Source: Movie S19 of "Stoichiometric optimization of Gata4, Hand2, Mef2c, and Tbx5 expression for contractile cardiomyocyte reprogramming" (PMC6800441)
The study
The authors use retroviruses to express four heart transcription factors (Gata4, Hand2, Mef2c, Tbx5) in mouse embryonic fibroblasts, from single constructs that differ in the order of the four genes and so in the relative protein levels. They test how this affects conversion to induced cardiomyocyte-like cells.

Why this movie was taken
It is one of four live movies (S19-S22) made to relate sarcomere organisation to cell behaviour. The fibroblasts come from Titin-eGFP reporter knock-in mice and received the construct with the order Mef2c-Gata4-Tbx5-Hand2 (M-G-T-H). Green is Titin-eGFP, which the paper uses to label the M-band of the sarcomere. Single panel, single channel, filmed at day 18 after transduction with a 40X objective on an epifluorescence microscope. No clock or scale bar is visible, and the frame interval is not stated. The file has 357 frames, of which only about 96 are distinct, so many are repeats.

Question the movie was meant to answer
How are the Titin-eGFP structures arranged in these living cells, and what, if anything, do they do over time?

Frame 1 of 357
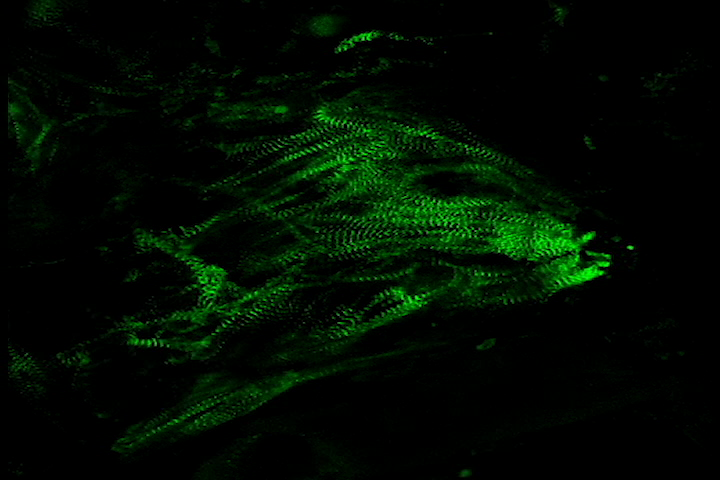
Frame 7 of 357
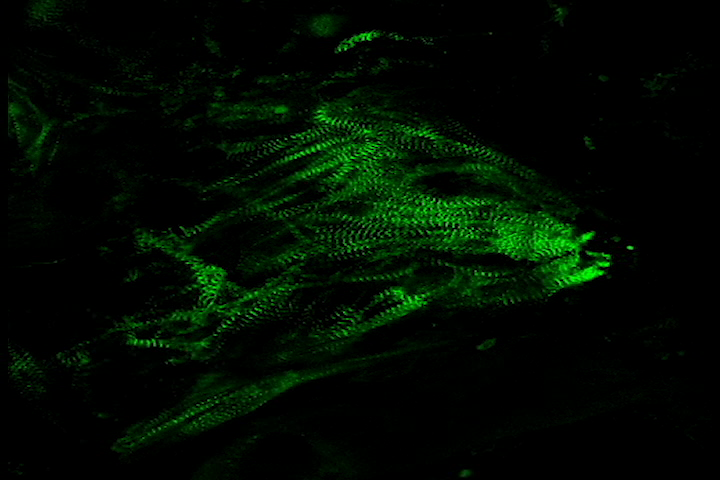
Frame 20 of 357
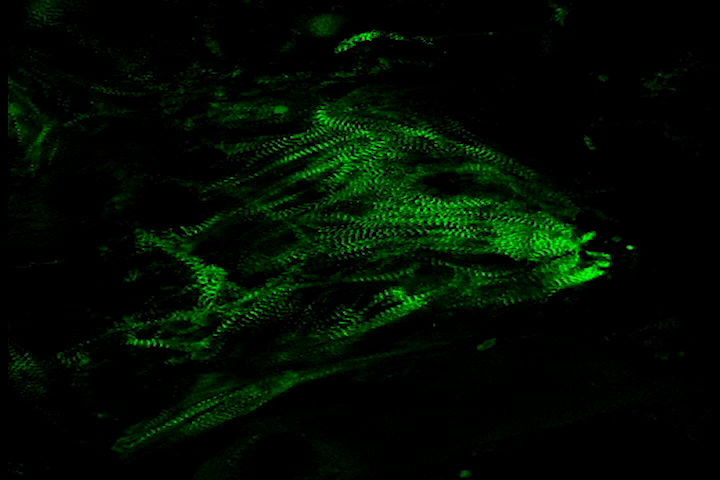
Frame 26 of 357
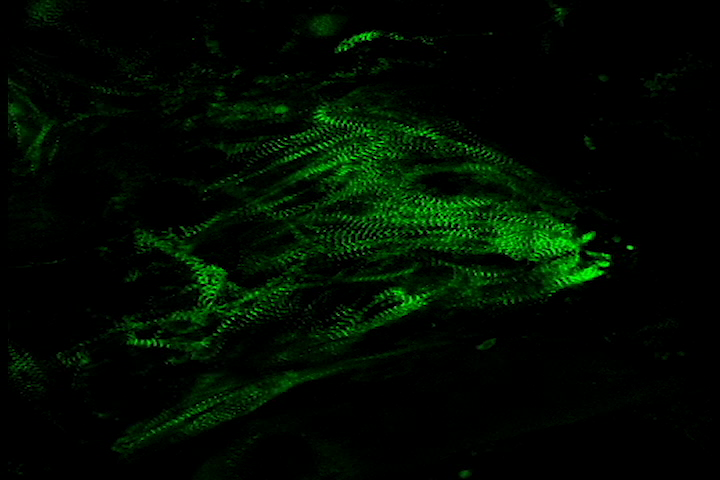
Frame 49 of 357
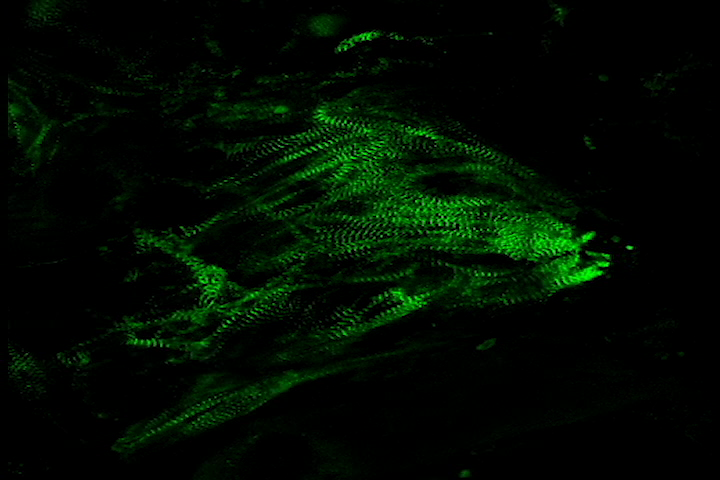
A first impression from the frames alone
Neighbouring myofibril groups in one striated cell contract at different moments and only occasionally together. The frames show M-bands drawing together in one bundle while an adjacent bundle rests or relaxes (26, 56, 91 to 97, 140 to 146). Wide central recruitment appears only near 121 and 164. In a mature cardiomyocte an action potential normally releases calcium almost synchronously throughout the cell. Regular sarcomeres without unified activation suggest that the contractile lattice has developed ahead of excitation-contraction coupling. Patchy calcium release or weak mechanical linkage are the inferred causes. Sparse camera sampling of a travelling wave could look similar.

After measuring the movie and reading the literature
Patchy bundle beating is probably a scan-timing artefact
Different muscle bundles in these reprogrammed cells seem to twitch at different times, but the moving zones are mostly horizontal strips that ignore the direction of the bundles, as expected if a slow line-by-line scanner caught each brief beat in only a few image rows.

Not testable here: the scanner itself, its line time, and calcium. One test came out against my reading: no beat rhythm appeared when image rows were unwrapped as time.

The first reader saw groups of myofibrils pulling together at different moments and inferred a contractile lattice ahead of its calcium signalling. The motion is real; the timing inference is not supported.

S19 contains 30 distinct images, repeated and played twice. Every image shows local displacements in a different place, largest at frames 121 and 164, as reported. They often converge from left and right, as contractions do.

Their shape decides. The moving zones are strips about 20 rows thick, roughly three per image. In seven boxes where bundles run obliquely, from S19, S21 and S22, 88 of 133 single events lie nearer the image row than the bundle. The same detector on simulated data gives 17 of 121 if separate fibrils contract and 90 of 123 if rows are sampled in turn. Pooled activity lies within 5 degrees of the row in eight of eight boxes. In S22 strips cut across a diagonal cell.

The best explanation is line-by-line scanning. A twitch shorter than the frame displaces only the rows scanned during it; rows scanned before or after look relaxed, as if neighbouring bundles fired separately. Bundles in the same rows should then move together. In S19 the opposite half also moves in 61-74% of strips, against 28% by chance, and in the S22 body in 78-83% against 25%.

Evidence against: the legend names an epifluorescence microscope, and Methods mention a laser scanner only for stained cells. Six of seven boxes had a row majority, but the S22 arm had 8 of 22, between the two simulations. S20 cannot decide because its bundles lie near the row, and its left cell had 2 of 11. S21 halves share strips weakly, significantly in one direction only, and several distant column pairs do not exceed chance. Some true asynchrony therefore cannot be excluded.

The paper uses these movies only to show that M-bands contract; Figs 2 and 3 show fixed cells and counts. Raster distortion of beating heart tissue is already described (PMC4428079), and true sarcomere asynchrony has been measured at 67-100 frames per second. What remains is a caution: the apparent bundle asynchrony in S19, and similar motion in S21 and S22, should not be read as unsynchronised activation without fast imaging.

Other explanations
Independent activation of neighbouring bundles (first reader): for, one bundle moves while another is still in a frame, and the S22 arm and S21 co-movement are incomplete; against, 88/133 events follow the row, where fibril-wise motion would give about 14%. About 6% as the main cause; as a minor addition it is not excluded. Travelling wave sampled sparsely: for, gives local zones; against, would need row-parallel fronts of equal thickness in differently oriented cells. About 3%. Stage vibration or scanner jitter: for, row-shaped; against, displacement converges from both sides and global shift is at most 0.36 px; the S20 halves, separate cells, share 0 of 7 and 29% of 7 strips, too few to count for much. About 2%. Interlace or codec: for, some frames mix fields; against, mixed frames were dropped and strips are about 20 rows thick. About 1%. Camera rolling shutter is argued from general knowledge to be too fast for 20-row twitches.

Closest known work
Nearest: PMC4428079 (opened), a review of in vivo cardiac microscopy describing in-frame distortion when a raster scanner images beating tissue. Same mechanism; differs in being whole heart in the animal. Left as new: only that these four published movies of induced cardiomyocytes carry it and can be misread as bundle asynchrony. PMC6201912 (not opened; abstract): within-frame warp in raster-scanned retina. PMC11327019 (opened): true asynchrony of adjacent sarcomeres at 100 fps, and in neonatal cells with synchronous local calcium; differs in scale and speed. PMC13574337 (opened): stochastic sarcomere heterogeneity in hiPSC cardiomyocytes at 67 fps. Searches for uncoordinated beating in directly reprogrammed cells gave no matching title.

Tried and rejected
Isotropic optical flow gave patches that at first fitted asynchronous bundles. Anisotropic row matching showed strips but is biased towards rows, so no claim on shape rests on it. The Fourier fibril axis of a check picked bundle spacing in several boxes; axes were remeasured by structure tensor, and the simulations were repeated at those axes. Unwrapping rows as time gave no significant beat period in any field. Strip asymmetry was uninformative. My first version said all three other movies showed the strips and that S20 excluded jitter; S20 cannot decide either, so both were withdrawn.

